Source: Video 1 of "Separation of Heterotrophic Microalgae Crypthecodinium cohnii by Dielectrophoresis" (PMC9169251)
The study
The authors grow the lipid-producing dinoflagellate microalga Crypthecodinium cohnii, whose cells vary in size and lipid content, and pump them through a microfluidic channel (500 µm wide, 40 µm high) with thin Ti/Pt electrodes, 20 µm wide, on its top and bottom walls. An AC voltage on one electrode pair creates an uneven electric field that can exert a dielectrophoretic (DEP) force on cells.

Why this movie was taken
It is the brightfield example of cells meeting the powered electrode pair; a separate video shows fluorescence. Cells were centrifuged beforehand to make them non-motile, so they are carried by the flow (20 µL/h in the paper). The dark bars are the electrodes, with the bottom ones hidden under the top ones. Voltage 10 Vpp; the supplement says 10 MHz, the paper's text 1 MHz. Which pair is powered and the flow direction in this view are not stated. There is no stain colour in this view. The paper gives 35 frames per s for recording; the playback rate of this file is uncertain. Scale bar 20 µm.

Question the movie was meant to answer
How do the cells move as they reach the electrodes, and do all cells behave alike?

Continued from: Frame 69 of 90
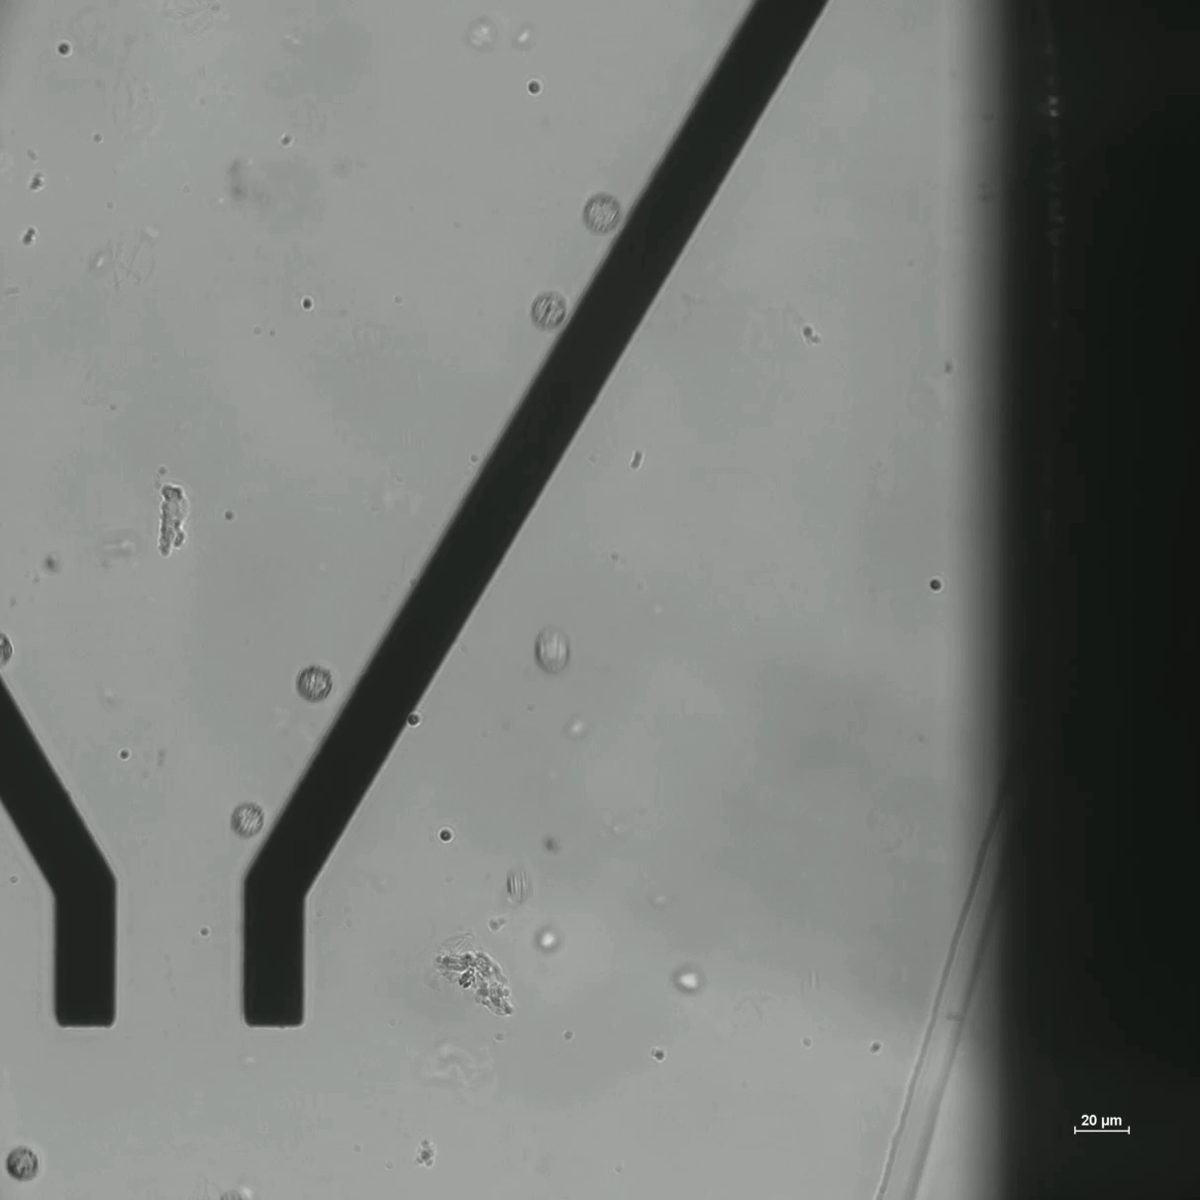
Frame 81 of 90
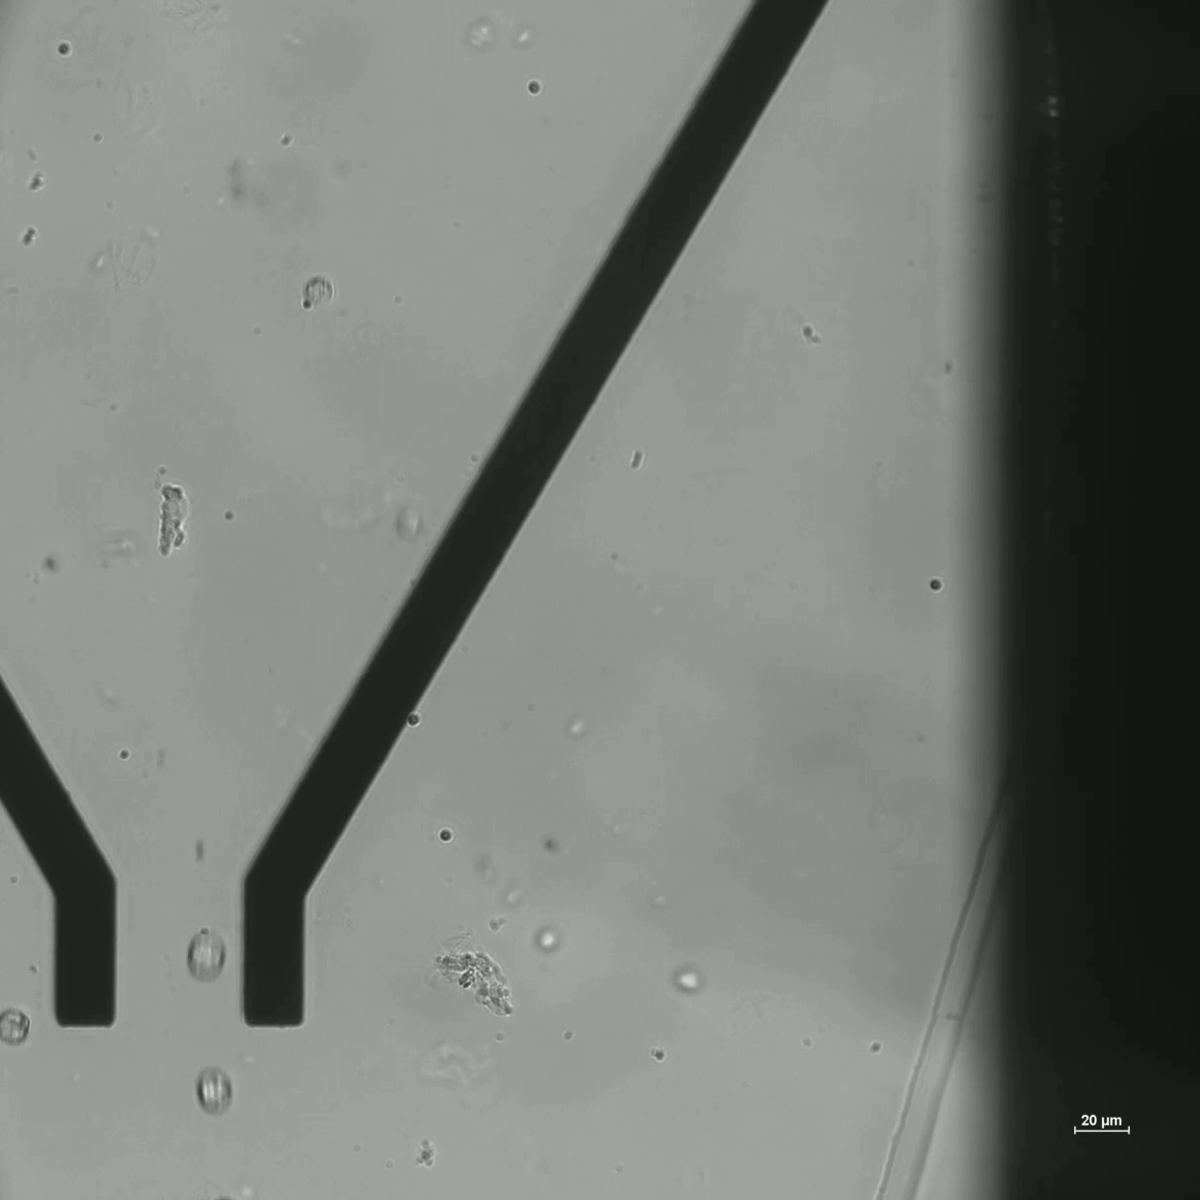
The strongly guiding arm is turning fast, large cells as well as slow ones. Two cells about 14 µm across slid along its edge, speeding up from about 20 to 26 µm per frame. They sank deepest beneath the metal as they passed the leaky middle stretch, then eased slightly back out, rounded the bend and ran through the gap at about 30 µm per frame, matching the visible crosser (about 32). The push therefore seems weakest at that stretch, yet it does not release every fast cell. Electrodes on both walls are known to push cells toward mid-height by negative DEP (PMC6780211), and that would explain the speeding up, because flow is fastest there.

Two slower cells took the same route and reached only about 20 µm per frame in the gap, probably because they stayed nearer a wall. Meanwhile, a faint, blurred cell probably crossed the strong arm, again at its middle; weaker repulsion or a different height could explain why it was not held.

At the opposite arm, another slow cell apparently crossed at about 12 µm per frame, again suggesting weak or absent power. Upstream, a blurred, rounded newcomer nears the strong arm at about 30 µm per frame, not yet turned, with a pale strand moving along at its side.

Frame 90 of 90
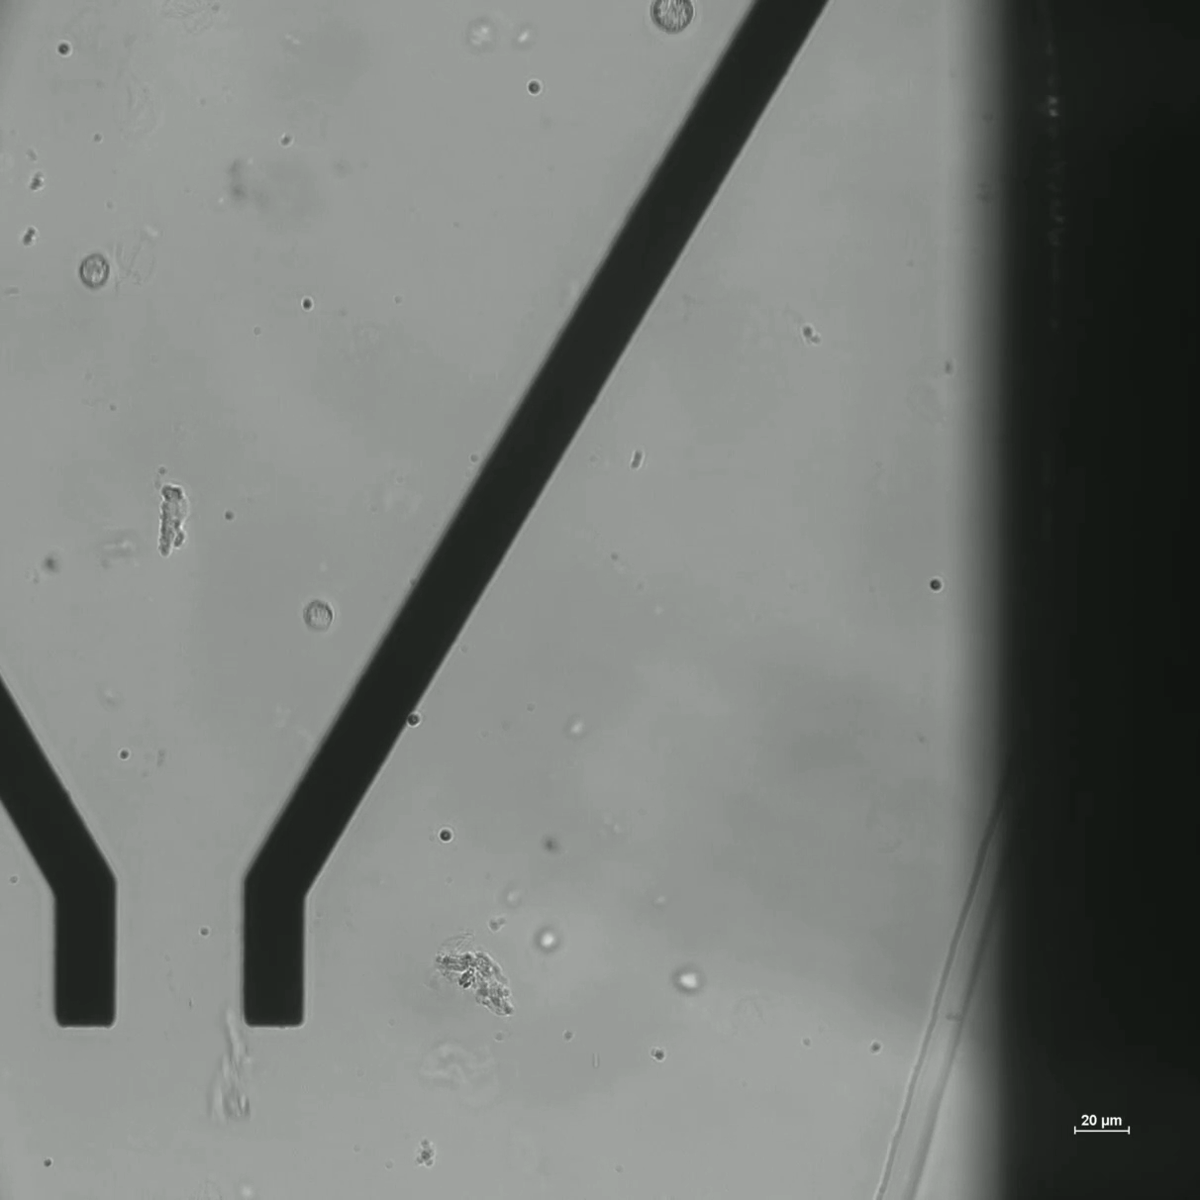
The strongly guiding electrode is now steering a rounded body that drags a pale, irregular strand about 35–40 µm long. The body and strand had travelled as one since entering. When the body met the edge it sank partly beneath the metal; the strand swung from crosswise into line with the arm and the whole slid along at roughly 24 µm per frame, then left beside the gap electrode's tip with a compact head, probably the same body, leading. Its sideways shift of about 60 µm fits negative DEP, while shear and field torque could align the strand. It came in fast but met the arm beyond the leaky middle stretch and was held. The strand may be shed cell covering or secreted polysaccharide. Centrifugation can make other dinoflagellates shed their covering (PMC7591879), and C. cohnii releases polysaccharide (PMC4425076), but unstained its identity is a guess.

The faint crosser continued straight at about 31 µm per frame. Both large guided cells left downstream. Two slower cells inside the funnel advance nearly straight at about 13 µm per frame, neither yet turned, and a large newcomer has just entered near the strong arm.

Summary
Negative DEP, drag and position in the flow together set the paths of these non-motile *C. cohnii* cells. The flow carries each cell into the funnel, and the strongly guiding arm pushes it away from the strong field. Where drag across that arm is balanced, the cell slides along the edge to the gap. Sliding was clear by frame 13, and by frame 25 cells of about 11–13 µm were turning. Slow cells turned clear of the metal, while faster ones went partly beneath it (frames 26–29). The arm also leaked: blurred cells emerged beyond it at frames 31–33, and more followed through frame 81. Nearly all sank under the same middle stretch of the arm, about 70 µm long, after first sliding along it. Fast cells of about 14 µm dipped deepest there, yet were still guided (frames 73–81). On the opposite arm, cells crossed with little turning from the start (frames 4–7, 28–31, 57–81), so it was probably weak or unpowered. Some apparent groups separated (frames 38–57), while a pair, a three-cell cluster and the refractive body with its partner stayed together. Real elapsed times are uncertain because the playback rate is unknown.

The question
Cells do not all behave alike. Many slow or turn at the powered electrode and slide along it into the gap (frames 13, 25–27, 34, 45, 81), while others pass beneath it and continue nearly straight (frames 31–34, 57, 69). The movie answers clearly how cells move, but only partly why they differ. Crossers were mostly fast and blurred, which suggests that height and drag matter, but similarly fast cells were guided, crossers differed in size, and the clustering of leaks suggests a locally weaker barrier. Slow cells often met the arm beyond that stretch, so speed and place are partly confounded. In the companion fluorescence movie of the same view, four crossers traced upstream were dimmer than 24 guided cells, at about a quarter of their median signal. If that signal reports lipid, low-lipid cells may cross more easily, but small size and blur also dim a cell. In another microalga, lipid changed DEP clearly at 100–800 kHz but only weakly at 1–30 MHz (PMC8471556). Which arm is powered is inferred from cell paths. Without stain, height measurement or a voltage-off control, this movie cannot link crossing to lipid content, and negative DEP is strongly supported rather than isolated.

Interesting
Leaks recur at one stretch of the arm. A coating flaw, a misaligned electrode pair or a thinned metal line could weaken the field there; insulated gaps let small cells through similar electrodes (PMC7570220). The clustering is well supported, its cause is a guess. Moving the cell stream along the arm, or flowing uniform beads, would separate a weak spot from cell properties.

Some cells travel as lasting groups. A pair (frames 27–45) and a three-cell cluster (frames 31–57) rolled without separating. *C. cohnii* divides inside the mother cell after losing its flagella (PMC9959387), so these could be unseparated daughters, but centrifugation or secreted polysaccharide could also stick cells together. Attachment is likely; its cause is a guess. Wall and DNA stains, with uncentrifuged controls, would test this.

A strongly refractive body rolled along in contact with one cell throughout (frames 27–45), bright at frame 27, dull at 34 and bright again at 45. It could be a lipid-rich cell or released oil. My confidence is low because focus and orientation alter brightness. Nile red or BODIPY with a membrane or DNA stain, plus focal stacks, would separate these.

A rounded body trailing a pale strand about 35–40 µm long was guided along the arm and left by the gap (frames 76–90). The strand might be shed covering or polysaccharide, suggesting a stressed cell; centrifugation is known to trigger shedding in other dinoflagellates (PMC7591879). Guidance is moderately certain, identity is not. Calcofluor and lectin staining before and after centrifugation, with the voltage switched, would test both.

